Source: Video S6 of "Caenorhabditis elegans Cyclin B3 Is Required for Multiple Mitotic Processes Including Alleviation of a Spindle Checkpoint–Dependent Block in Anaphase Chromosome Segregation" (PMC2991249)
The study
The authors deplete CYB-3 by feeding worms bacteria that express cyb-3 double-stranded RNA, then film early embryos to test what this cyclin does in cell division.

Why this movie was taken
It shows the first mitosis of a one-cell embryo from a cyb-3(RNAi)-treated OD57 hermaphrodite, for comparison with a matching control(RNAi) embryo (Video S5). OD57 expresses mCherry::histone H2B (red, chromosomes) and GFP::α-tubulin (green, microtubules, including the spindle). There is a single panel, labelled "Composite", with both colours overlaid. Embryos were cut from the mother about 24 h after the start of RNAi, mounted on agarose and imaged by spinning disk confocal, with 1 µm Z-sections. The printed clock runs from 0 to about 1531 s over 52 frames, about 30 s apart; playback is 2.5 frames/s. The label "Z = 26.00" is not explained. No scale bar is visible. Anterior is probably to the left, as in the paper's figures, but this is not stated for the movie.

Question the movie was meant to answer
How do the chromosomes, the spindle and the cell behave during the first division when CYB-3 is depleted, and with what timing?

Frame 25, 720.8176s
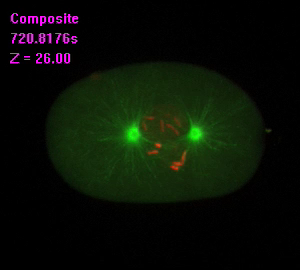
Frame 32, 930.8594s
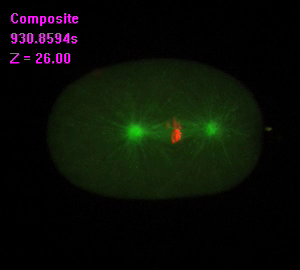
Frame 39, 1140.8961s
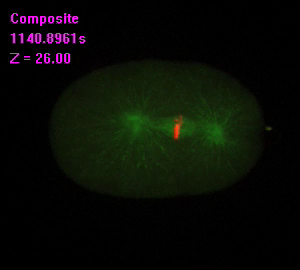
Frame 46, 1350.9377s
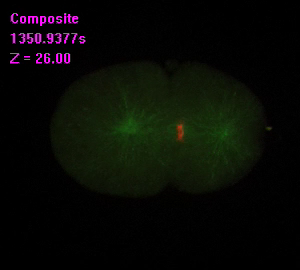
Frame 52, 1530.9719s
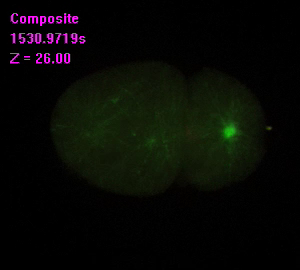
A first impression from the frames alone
The unsegregated plate widens and develops a paler interior as the furrow deepens, possibly an abortive sister separation. Seen: up to frame 44 the plate is a narrow solid bar. In frames 46-49 it is shorter, wider and uneven, with two edges around a dimmer centre, almost X- or ladder-like, and it then loosens. By frames 49-50 its tilt no longer matches the pole-to-pole axis. Known: if cohesion is lost without productive pulling, sisters can lie close together in parallel. Inference: the sisters may have parted by a small distance, or their kinetochore faces may be pulled, without poleward travel. This matters because it would separate failed cohesion release from failed force transmission. Alternatives are a defocused plate (the plate dimmed abruptly at frame 45) or early decondensation.

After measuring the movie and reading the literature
No visible split in the stalled chromosome plate
In this worm embryo lacking cyclin B3, the stalled chromosome plate dims, widens slightly and finally loosens as the cell pinches, but its "hollow centre" is best read as coarse colour pixels on a bar that is no longer overexposed, and it gives no evidence that the sister chromosomes came apart.

When a cell divides, sister chromosomes normally part abruptly. In this cyclin B3-depleted embryo they stay in one plate while the cell furrows. The first reader thought the plate became hollow in frames 46-49, as though sisters had parted slightly and stopped. The decisive tests, original Z-stacks and a kinetochore marker, cannot be run on this movie.

Across the spindle axis, 0 of 12 frames (40-51) has a dip above 0.01. Width rises from about 4 px in frames 42-44 to 5-6 in 45-48 and 6.5-8.5 in 49-51, but several earlier frames were as wide as 45-48. The plate is not shorter. Paleness is mainly a dip along the bar, already present at frame 44.

Display limits can make this look. Red is clipped in 11 of 12 frames 33-44 and in none of 45-50. It is stored in two-pixel blocks, about three samples across the bar. Brightness falls at frame 45 and returns by 48, when the plate looks solid. Focus jitter is the likely, untested, cause.

The measure detects true separation: two peaks 15.5 px apart in the control and 10 px apart after cyb-3 and mdf-1 co-depletion. Against my reading, a two-sheet model fits better than blur in 7 of 7 frames, clearly at 45, though with one more parameter, and simulated splitting shows only at 5-6 px. One row of frame 49 dips, and the poles still move apart. A parting below roughly 1 um is therefore not excluded.

From frames 48-49 the plate turns off the pole axis and then loosens. One of three other cyb-3(RNAi) movies, S8, clearly loosens: an irregular cluster beside a new aster, not two plates. Spindle loss as the cause is inference. S27 and S17 end with a plate, but are weak tests.

The paper, citing this movie, says that segregation and decondensation did not occur while centrosomes broke down and reformed. Figures 3, 4, S3 agree. I found no account of late loosening, but Figures S6 and S7 were not opened. Nearest other case: separase-depleted worm embryos continue the centrosome cycle with unseparated sisters.

Verdict: modest widening and late loosening are seen; the hollow interior is best explained as display and sampling; abortive separation is unsupported, not disproved below the resolution limit.

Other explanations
Contributions overlap, so these need not sum to 100%.
1. Abortive sister separation below the detection limit, about 8%. For: widening; two-sheet fits at 1.5-3.25 px in frames 45-50; poles still move apart. Against: blur fits nearly as well in most frames; frame 48 is solid; S8 ends as an irregular clump; merged kinetochore stain in most fixed plates, which is not from this late stage in live embryos.
2. Early decondensation, about 20% as a contributor at 50-52. For: falling peak, growing width. Against: brightness returns at frame 48, though only to a clipped reference; compact rods in S8 by eye; paper says it did not occur.
3. Z jitter as the main cause of dimming at 45 and 47, about 60%. For: abrupt and reversible. Against: does not explain turning at 49-51; no stack to prove it.
4. Twisted or disordered plate built up over the delay, about 15%. For: the paper says twisting increases with the delay. Against: not resolvable in H2B.
5. Push or cut by the furrow, under 10%. The paper says furrows often cut plates; no cut is seen here.

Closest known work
Nearest: PMC2991249 (source; passages opened). Same embryo: an unsplit plate persists through furrowing and centrosome reformation. Left over: the late turning and loosening, in 2 of 4 cyb-3(RNAi) embryos viewed (S6, S8), a minor addition.
PMC3722485 (passages): separase-depleted worm embryos keep the centrosome cycle with unseparated sisters; differs in the protein removed.
PMC3149067 (passages): human cells held in metaphase scatter chromosomes through partial cohesion loss; differs in needing a long arrest with spindle pulling.
PMC6168270 (passages): partial cohesin loss in fly embryos disturbs alignment, measured by profile width, without chromatid disjunction; so width alone does not show parting.
PMC7660922 (passages): CycB3 and APC/C in flies; cites the worm arrest as checkpoint-dependent.
PMC3411242 (one passage): CYB-3 dosage and anaphase timing; no plate structure found.

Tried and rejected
Row dip counting: 1 hit, frame 49. Two-sheet fits: lower error in 7 of 7 frames but degenerate with blur, so not used as proof either way. The oriented measure of a check isolates one blob, so its zero dip in S5 anaphase is not a valid positive control; checks are. The first S10 box missed the plate and was redone. S27 is 8-13.5 px wide from frame 14, with no dip, so it cannot test late widening. Summed red was not used to claim decondensation, since it jumps between frames and is clipped early. Pole finding fails at 50-51, so tilt rests on frames 44-49.

